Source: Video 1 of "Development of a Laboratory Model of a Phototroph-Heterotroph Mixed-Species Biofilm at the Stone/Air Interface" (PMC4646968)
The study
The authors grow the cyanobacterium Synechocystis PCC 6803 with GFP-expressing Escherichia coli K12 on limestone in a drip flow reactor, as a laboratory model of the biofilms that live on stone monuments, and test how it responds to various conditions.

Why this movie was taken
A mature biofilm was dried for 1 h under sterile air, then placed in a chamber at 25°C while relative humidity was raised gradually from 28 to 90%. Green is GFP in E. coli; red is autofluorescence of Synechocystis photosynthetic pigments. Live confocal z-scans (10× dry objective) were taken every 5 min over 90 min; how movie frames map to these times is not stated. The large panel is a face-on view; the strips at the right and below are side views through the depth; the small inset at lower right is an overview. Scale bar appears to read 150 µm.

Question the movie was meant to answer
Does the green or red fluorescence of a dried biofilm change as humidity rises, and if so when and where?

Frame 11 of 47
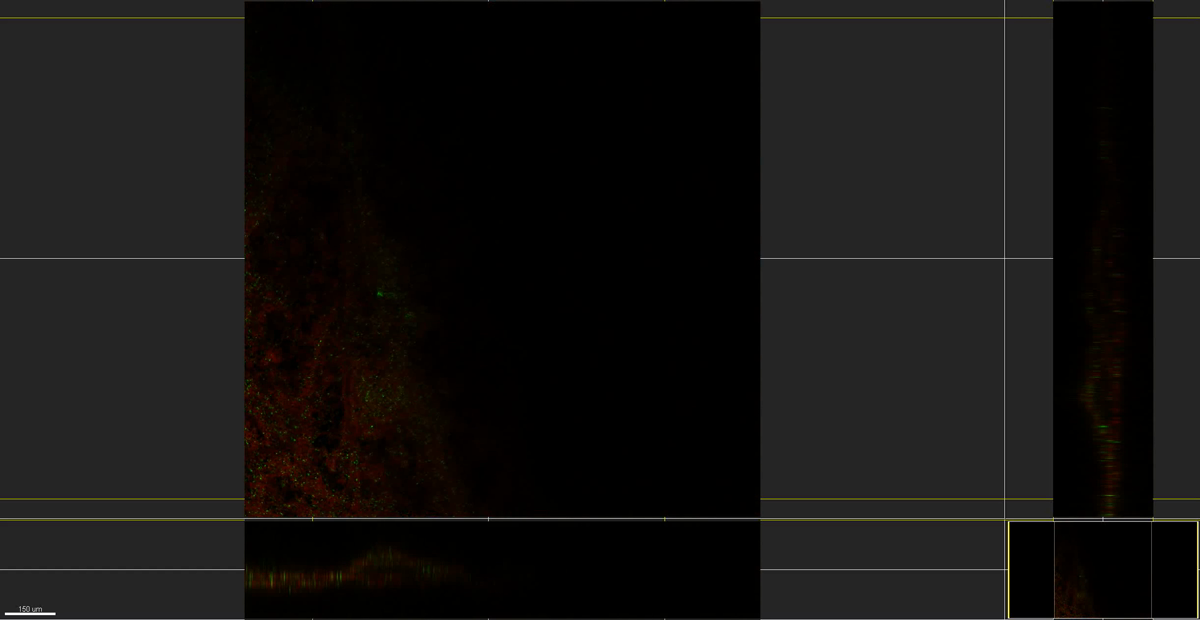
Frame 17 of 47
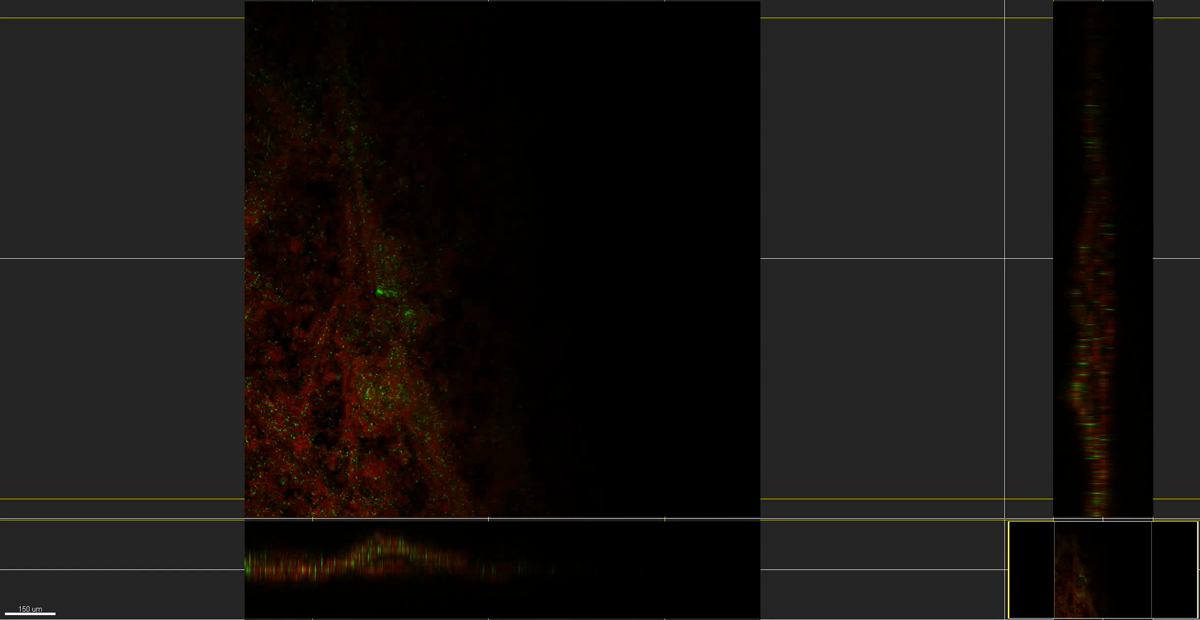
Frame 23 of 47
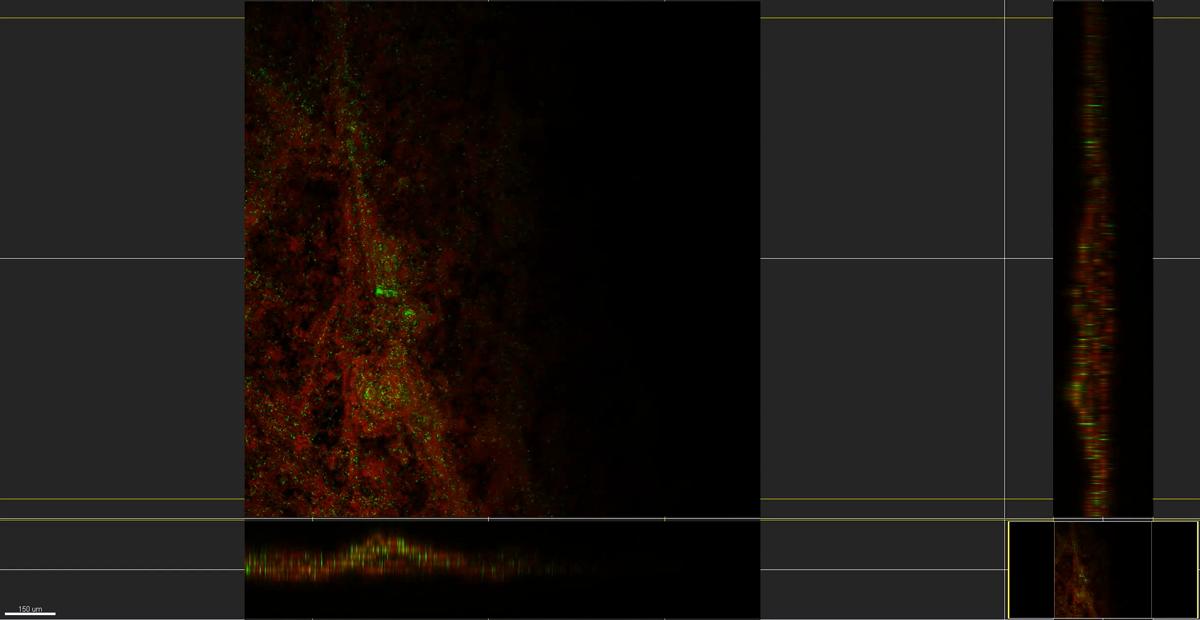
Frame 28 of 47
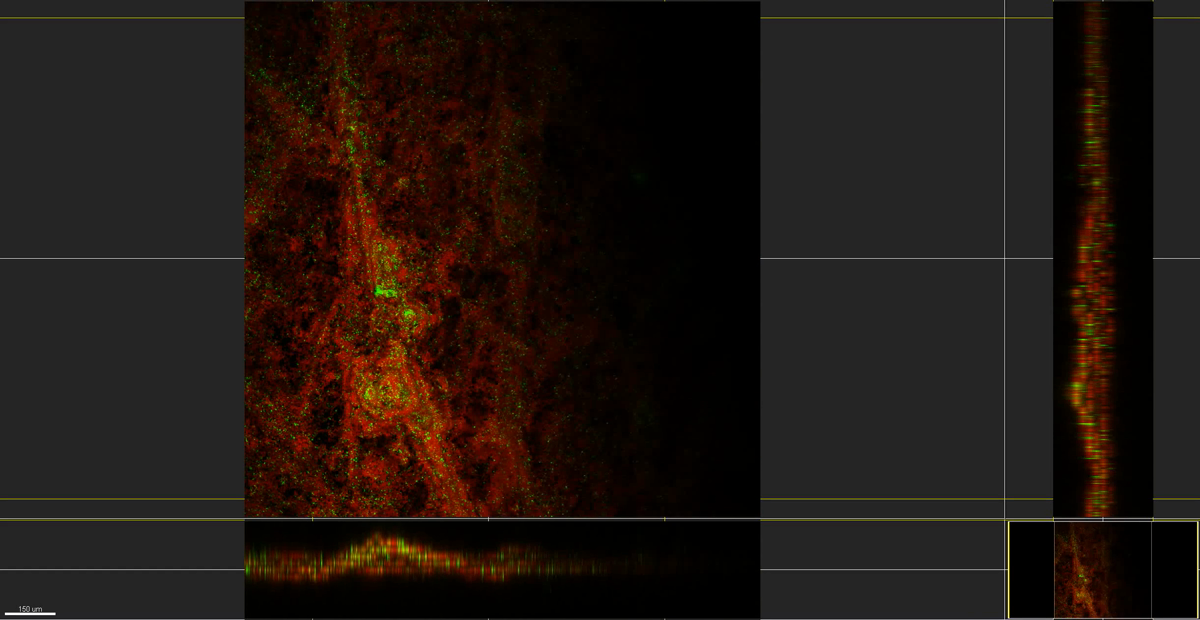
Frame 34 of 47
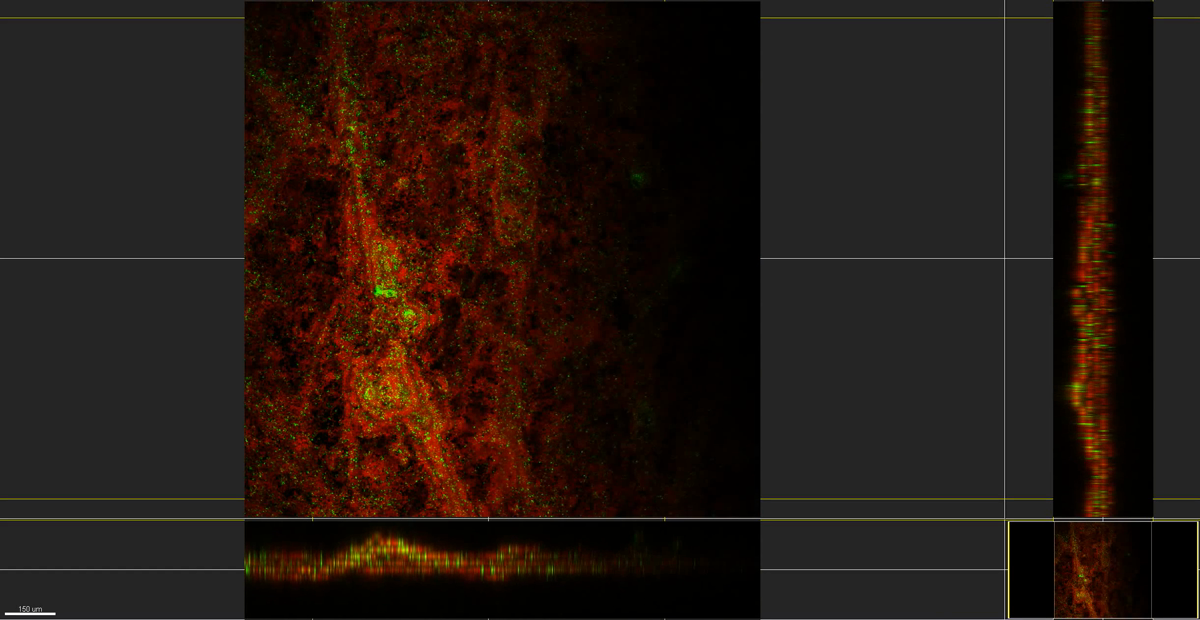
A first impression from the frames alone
The recovering edge looks GFP-rich first and pigment-rich later. In frames 14-20 the main ridge looks relatively rich in GFP, and Synechocystis pigment becomes more prominent by 25-29. The second ridge seems to repeat this, mixed or GFP-leaning around 25-29 and pigment-rich by 37 (seen, not measured). A scattering obstruction would usually cut shorter wavelengths more, so its clearing edge should favour pigment first (established knowledge). Pigment lagging GFP is what delayed relief of quenching or phycobilisome recoupling could look like (inference). Display black levels and video chroma compression in dim areas could mimic it, and the two signals fell by similar fractions on the mound.

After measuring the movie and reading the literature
Green returns slightly before red after rewetting
As a dimmed biofilm brightens again in humid air, bacterial green returns a few minutes before cyanobacterial red, but the side view shows no clear difference between dimming and recovery, and both colours fade like a smooth shadow, so the order is not evidence about pigment biology.

First, what could not be tested or came out against the idea. There are no raw stacks, inert fluorescent reference or spectra through time, so the cause of the colour change is untested. And when dimming and recovery are compared at equal green in the side view, no clear difference appears: red is lower during recovery in only 6 of 10, 8 of 15 and 7 of 13 columns.

What is seen: after drying, this two-species biofilm starts bright, darkens from right to left within about five frames, then brightens from left to right. Face-on, green returns before red. Red reaches 20% of its final level later than green in 165 of 165 patches, by a median 1.25 frames, and at half-level by 0.63. At equal green, dim recovery has about 19% less red than dim loss in 111 of 111 patches, but above 60% brightness the gap is gone. Both ridges become redder face-on. In the side strip green leads in 16 of 19 columns, by about half a frame, but the mound there keeps its ratio through recovery.

My first thought was that refocusing explained this, because the stack shifts about 18 pixels in depth as recovery begins. A further test weakens that: patches recovering later lag too, 133 of 133. The z-shift remains a confound at onset only. During recovery, the colour tracks how bright a patch is, with little dependence on when it brightens. That fits an obstruction that is slightly wavelength dependent, or a dim-red display effect, though no single red threshold fits both dimming and recovery. Equal black level and compression mostly act the other way.

The larger change looks optical (inference). Both channels follow nearly one smooth diagonal gradient, and a GFP clump at right falls to about zero and almost fully returns. Pigment quenching would not remove GFP. An obstruction need not clear red first if it involves droplets, edges or chromatic focus (established optics, applied by inference).

The paper calls recovery simultaneous. Figure 4B shows it as whole-field curves, with green slightly above red until about 125 min (by eye); its timing makes the lag about 3-6 min. Drying is known to quench phycobilisomes and photosystems in Leptolyngbya. Only the spatial lag is left as new, in one movie; the biocide movie is no test.

Verdict: green-first order partly confirmed; optical or display origin about 75%, pigment quenching relief about 10%.

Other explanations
1) Delayed relief of pigment quenching or phycobilisome recoupling (about 10%). For: green leads red in 165 of 165 face-on patches and 16 of 19 side-view columns at 20%; dried Leptolyngbya is quenched (PMC6930311). Against: the side view lacks clear loss/recovery hysteresis; GFP vanishes too; the lag is small. A brightness-dependent ratio is also expected of some graded hydration models, so that point alone does not exclude it. Untested: raw intensities, spectra through time, fixed focus.
2) Refocus alone (about 5%). For: the 18-px z-shift coincides with recovery onset, and side-view mound G/R rises then. Against: 133 of 133 patches crossing 20% in frames 15-32 still lag.
3) GFP itself recovering faster or differently on hydration (about 10%): untested.
4) Ordinary codec or common black level alone: simulated; mostly lowers G/R when dim, with occasional spurious values either way. Unlikely alone (included in display/projection).
5) GFP bleaching: may add to the long-term G/R fall, cannot make dim recovery greener than earlier loss; the authors' separate control lost under 5%.

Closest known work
PMC4646968 (opened; source) is nearest: same recovery as whole-field curves in Fig. 4B, called simultaneous. Left as new: only the per-patch lag and its travel across the field, both of uncertain cause. PMC6930311 (opened): dried Leptolyngbya ohadii has quenched phycobilisome, PSI and PSII fluorescence and is cited as regaining energy transfer on rehydration; different species, steady states, no GFP or front. PMC4223047 (opened): desert crusts green within minutes of liquid wetting; no GFP ratio. PMC13401097 (search abstract only): humidity-driven photosynthetic recovery in tree-trunk biofilms. No GFP-pigment lag on rewetting was returned by the searches.

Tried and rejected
Refocus as the whole cause: weakened, 133 of 133 later patches still lag at 20%. Common black level or codec as sole cause: mostly wrong direction. Static red-only threshold: fits recovery at about 5 counts, loss at about 0. Hysteresis in the side strip: not clear (6 of 10, 8 of 15, 7 of 13 columns below 1). Drift: under 2 px where registered, but registration failed in dim frames 7-13. Video_2: wrong experiment.

